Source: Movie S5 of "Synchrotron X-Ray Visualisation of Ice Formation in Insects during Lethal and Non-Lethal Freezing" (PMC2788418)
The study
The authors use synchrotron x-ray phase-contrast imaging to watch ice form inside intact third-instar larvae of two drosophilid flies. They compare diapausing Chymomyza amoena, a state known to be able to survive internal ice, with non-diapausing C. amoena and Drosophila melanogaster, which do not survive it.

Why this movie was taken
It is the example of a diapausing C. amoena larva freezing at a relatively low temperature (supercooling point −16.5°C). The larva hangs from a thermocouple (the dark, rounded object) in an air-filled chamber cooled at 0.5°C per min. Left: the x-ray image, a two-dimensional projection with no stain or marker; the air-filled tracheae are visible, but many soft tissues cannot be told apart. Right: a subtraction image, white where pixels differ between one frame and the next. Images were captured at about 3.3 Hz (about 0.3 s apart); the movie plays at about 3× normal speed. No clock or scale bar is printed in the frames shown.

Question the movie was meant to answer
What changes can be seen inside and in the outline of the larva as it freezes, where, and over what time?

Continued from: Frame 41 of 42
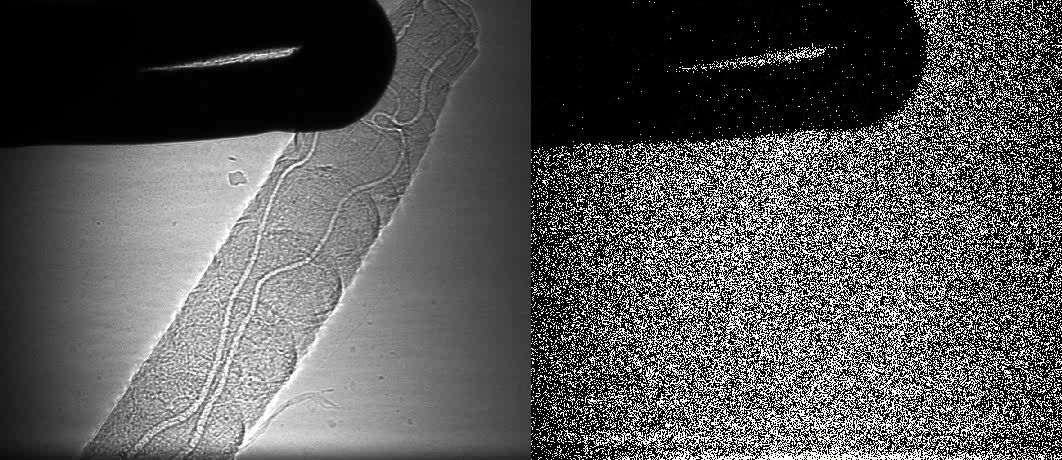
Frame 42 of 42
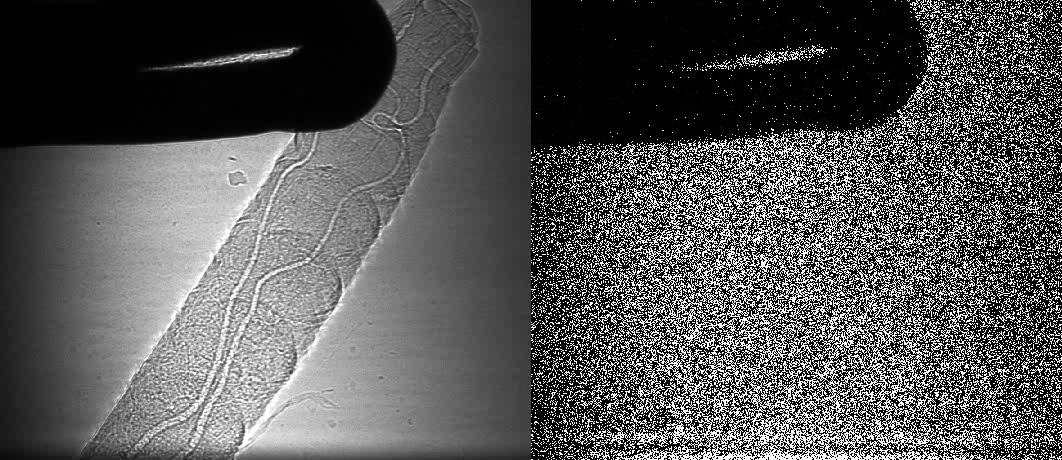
The larva did not visibly change in this last interval: its gas-filled tracheae, organ contours and cuticle margins stay where they were, its tissues keep the same granules, and the subtraction image shows only noise shared with the surrounding air.

The clip therefore ends with the visible body probably holding ice throughout and at rest in the position it took during the early shift. Over about 12 s, if these are successive captures, the larva jumped sideways, most strongly far from the thermocouple. Its smooth tissue turned granular, the coarsening ended near the thermocouple first and at the far end last, and the body became slightly wider. None of these changes visibly reversed, and the main airways did not collapse.

A slip at the attachment could add to the sideways jump, but would not explain lasting grain, local widening or their passage along the body. A temperature rise at the thermocouple, from heat released by freezing, would confirm the timing.

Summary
The larva is a cuticle-bound tube of haemolymph, in which ice can push directly on gut, fat body and air-filled tracheae. Times assume successive captures. For about 0.6 s the tissues were still and smooth, probably supercooled. At about 0.9–1.2 s (frames 4–5) the body shifted sideways, by up to about 6% of its width far from the thermocouple, and a fine grain appeared inside it. The shift then died away over about 1 s without reversing.

A slower stage followed. The grain kept coarsening, up to about twice its starting contrast in the far half, while air beside the larva did not change. From about frame 13 a faint zone of change travelled from mid-body toward the far end at a little over 0.2 body widths per second, reaching the edge of view near frame 29. The margins moved slightly apart as it passed. Tissue fell quiet near the thermocouple first and at the far end last, and little changed after about 9 s. The main trunks stayed gas-filled and kept their calibre.

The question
The movie answers it largely. Inside, smooth tissue turned granular from frame 5 onward and stayed so, fine tracheal branches became masked, and organs and trunks were displaced mainly in one interval of about 0.3 s. In outline, both margins shifted the same way, then spread apart a little, leaving the body about 1–3% wider than at the start. The first stage took about 1 s and the second about 7 s. The grain is probably ice: in the companion movie of a diapausing larva freezing at −3.3°C (Movie S1), visible spicules spread through the same kind of smooth tissue, and the two other deeply supercooled larvae (Movies S6 and S7) also jump first. The nucleation site is not seen, the first spread is too fast to give a direction, and no printed temperature confirms onset or completion. Projection does not show whether ice lies outside or inside cells; in freeze-tolerant organisms it generally forms outside them (PMC10880108).

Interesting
1. Freezing appears to have two stages, as in supercooled water droplets, where a burst of crystals is followed by a slower front paced by heat loss (PMC12289212). Here the slow zone moves away from the thermocouple, and similar zones do so in Movies S6 and S7, so the thermocouple may be drawing off the heat. Confidence is high for the zone and its direction, moderate for this cause. Hanging a larva from a poor heat conductor, with synchronised temperature readings, would test it.

2. The body widens where and when the slow zone passes, which suggests that much of the local expansion comes then and not in the first jump. Confidence is moderate, because the widening is small and rotation could mimic part of it. Imaging from two angles would test it.

3. Fine tracheal branches fade while the trunks remain clear. Ice grain may simply mask them, or pressure or fluid may narrow them, limiting oxygen delivery. Confidence is moderate for the fading and low for its cause. High-resolution imaging through freezing and thawing would show whether gas returns.

